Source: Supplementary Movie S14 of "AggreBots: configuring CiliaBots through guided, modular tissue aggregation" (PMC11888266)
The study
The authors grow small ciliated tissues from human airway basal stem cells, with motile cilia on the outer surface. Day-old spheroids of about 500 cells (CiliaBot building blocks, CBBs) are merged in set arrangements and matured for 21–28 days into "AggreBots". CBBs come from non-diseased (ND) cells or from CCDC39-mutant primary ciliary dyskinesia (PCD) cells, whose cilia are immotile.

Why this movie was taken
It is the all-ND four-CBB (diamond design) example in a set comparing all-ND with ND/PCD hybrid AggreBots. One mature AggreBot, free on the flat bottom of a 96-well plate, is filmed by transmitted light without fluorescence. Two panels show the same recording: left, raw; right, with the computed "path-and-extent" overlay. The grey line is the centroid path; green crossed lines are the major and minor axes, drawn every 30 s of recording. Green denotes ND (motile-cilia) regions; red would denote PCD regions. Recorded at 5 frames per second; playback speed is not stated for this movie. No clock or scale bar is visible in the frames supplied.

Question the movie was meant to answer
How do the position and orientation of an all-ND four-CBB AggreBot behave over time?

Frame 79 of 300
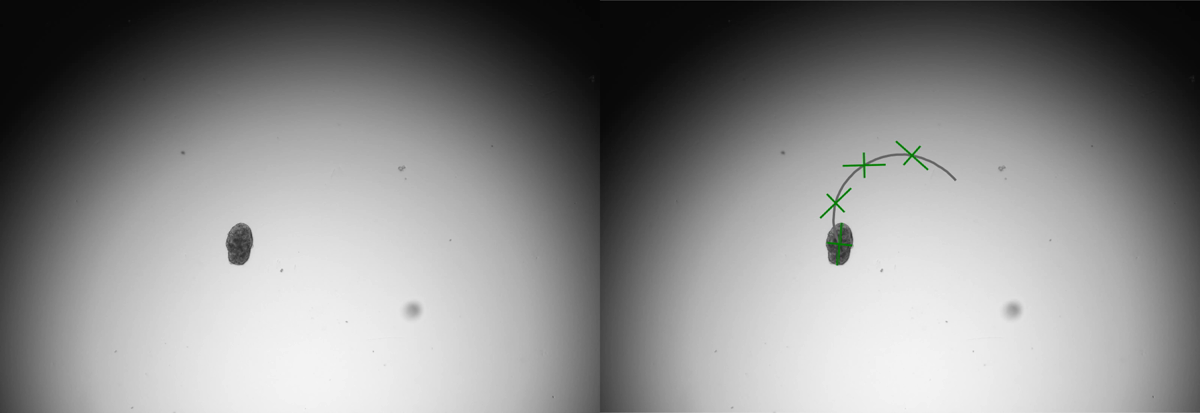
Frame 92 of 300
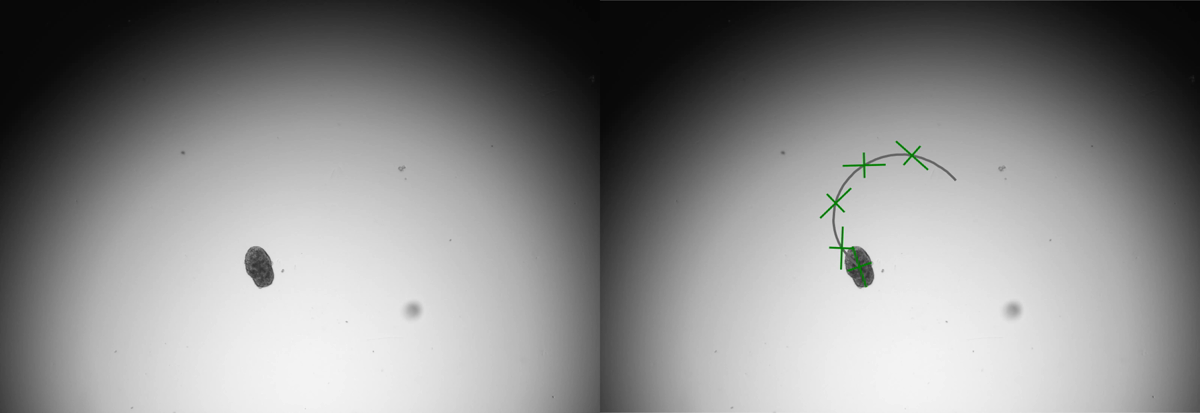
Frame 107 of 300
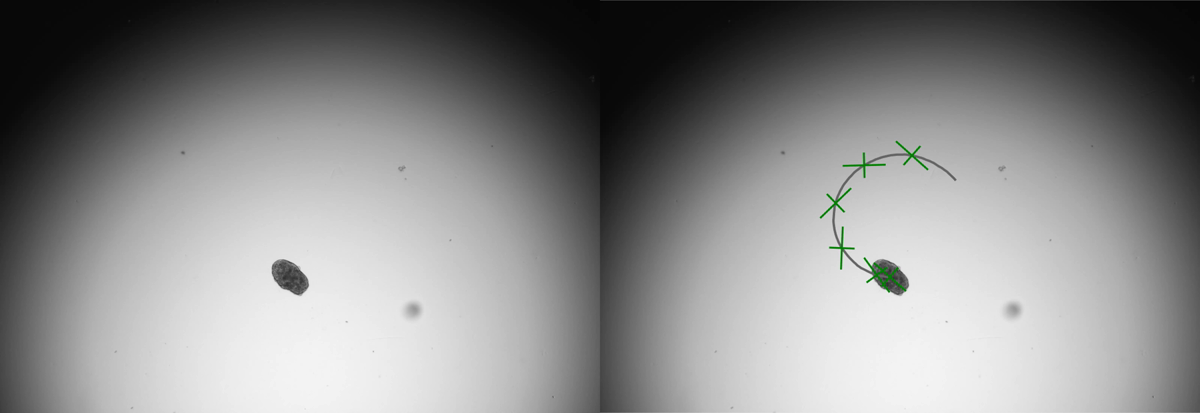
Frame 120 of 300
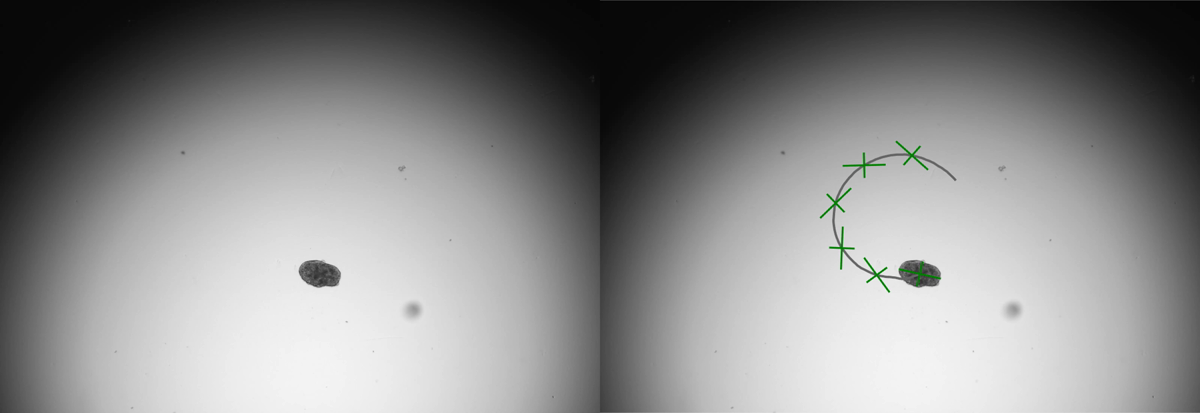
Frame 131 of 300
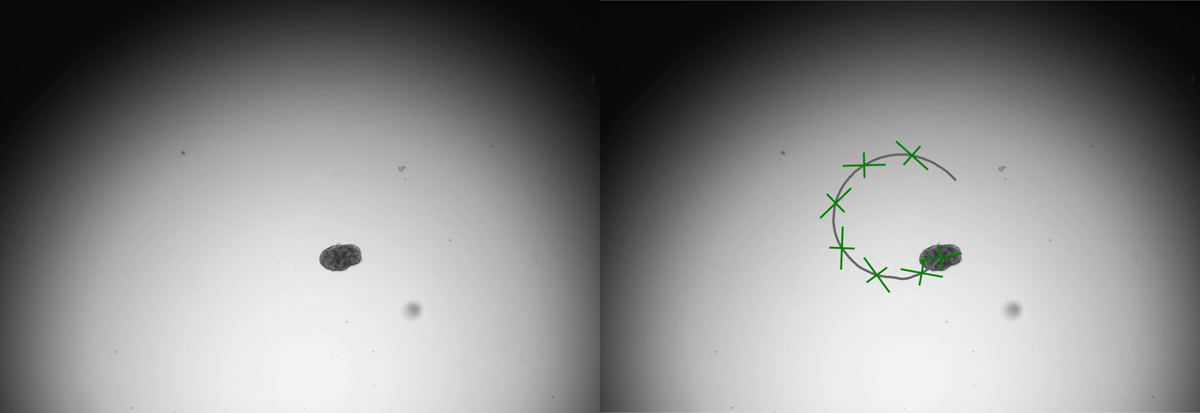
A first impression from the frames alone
Tissue probably captures a speck, holds it within its footprint through about a third of a turn, then drops it almost on its own centroid track. Seen: a settled speck stays nearly still as the inner flank nears it (79-94) and is hidden by 103. Its site is empty once uncovered (120). A similar speck appears behind the body by 163, at a previously empty spot about 2.2 body lengths away, then stays nearly still. By my rough reading of the close-ups, the pickup site lies slightly inside the centroid path and the drop site almost on it (body centred there near frames 150-152). A speck left at rest under the middle of the body at that moment would emerge at the rear about when this one does. So release may have occurred beneath the centre several frames before it became visible, and leaving directly astern says little about ciliary flow. Inference: ciliary flow may have a converging or stagnation zone under the body, or mucus may tether the speck. The background does not describe cargo pickup and timed release without engineering. Speck identity is not proven, because it is hidden in between.

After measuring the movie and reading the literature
Self-swimming airway tissue carries a speck, then leaves it
In one recorded event, a self-propelled clump of human airway tissue ran over a small speck, slid it across its body to a spot off to one side, carried it there through about a third of a turn in all, and left it on the dish.

The cause of this event is untested. No movie opened gives a second complete case, and no immotile-cilia control was opened. What follows is one event in one tissue.

That event is real and can be stated more firmly than the first reader could. That reader inferred a pickup and drop because one speck vanished and a similar one appeared. In fact the speck can be followed through the tissue.

For more than 90 frames it rests on the floor. The circling tissue nudges it ahead by a pixel or two and covers it with its inner flank around frame 98. The pickup site is uncovered, empty, from frame 113; the later resting site is first covered at frame 144. The two lie 97 pixels apart, about 2.2 body lengths, so the speck must have moved within the footprint.

After the tissue's own texture is subtracted, a dark spot remains in 55 of 55 frames from 101 to 155, above every one of 70 control frames. Its track meets the visible speck at both ends. Size agrees before and after; absorbance is 5-15% lower afterwards, a small mismatch. No comparable speck elsewhere comes or goes.

At first the speck is nearly left in place while the tissue slides over it, then it gathers speed. In body coordinates it crosses from the inner flank to a place behind and to the outer side of centre. It stays there over frames 125-151, with a standard deviation under a pixel and a range of about three, while both travel about 2.5 pixels per frame. It slips out at the outer rear within about six frames and soon stops. Release beneath the centre well before emergence, as first suggested, is contradicted.

Why it is held is open. Gradual spin-up fits entrainment in the gap beneath the body. The steady hold, and a speck axis that turned roughly with the tissue, fit sticking or mucus at least as well; I put these at about 55% and 35%. That the underside carries it is inferred from its sharpness and rapid stop on emergence.

Of five other movies, none shows a completed repeat. In S4 two specks are overrun about 11 frames before the end; the others offered no overrun speck that I saw, though S3 was screened on only six frames. The source text, Figs. 3 and 5 and captions examined do not mention the event. Algae entrain particles by similar contact, slide and loss, so the kind is known; the tissue-scale, off-axis hold was not found in my limited searches. Labelled beads on the floor, imaged from below with mucus kept or removed, would decide.

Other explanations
1) Temporary sticking or mucus tether, about 35%. For: near-fixed body position over f125-151; net axis change within about 18 deg of rigid co-rotation. Against: it slid about 23 px across the body before holding, and no strand is resolved. A mixture with entrainment is possible.
2) Mechanical wedging or dragging against the floor, about 7%. For: small push ahead before contact. Against: no slowing, body speed rises from 2.2 to 2.7 px/frame over f97-157, though this was not tested against an expected load.
3) Carried over the upper face, about 3%. Against: sharp and nearly at rest on emergence; settling time was not calculated and focus was not measured formally.
4) Two different specks, about 1%: opposed by the 55-of-55-frame track and by the field speck list. The 5-15% fall in absorbance is the only measurement pointing this way.
5) Tracking, compression or overlay artefact, under 1%: raw panel, and 70 of 70 control frames below the weakest event frame.

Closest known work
PMC4992151 (opened by passages), nearest: Chlamydomonas entrains micron-sized particles after near head-on contact; they slide along the body almost co-moving and are left behind. Same: contact, slide, co-move, loss. Differs: single cells and 1 um beads, mean carry 12.6 um, with just over half of the carry at the front of the cell. Left as new: one multicellular human airway tissue on a floor, flank entry, and a hold of 26 frames off to one side behind centre.
PMC10811512 (opened by passages), nearest tissue: Anthrobots; no particle pickup in the passages returned.
PMC6994979 (not opened; abstract opening): xenobots; object transport is recalled, not checked.
PMC5510807 and PMC5510810 (not opened): beads in flow driven by airway cilia.
PMC6737977 (not opened): Trichoplax gliding on ventral cilia.

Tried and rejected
A first body-frame tracker, with a time baseline that still contained the speck and a nearest-peak rule, lost it after frame 110 and followed texture; replaced by a texture model trained on speck-free frames with global peaks. Speck lists in other movies mostly flagged body fragments. In S4, debris drifts in and settles without touching the tissue, so drifting debris occurs in this set; in S14 no comparable second speck drifts. The speck at (182, 152) is not a counter-example: the body centre stays at least 29 px away and it is not overrun. Micrometre scale and real time were not fixed well enough, so pixels and frames are used.

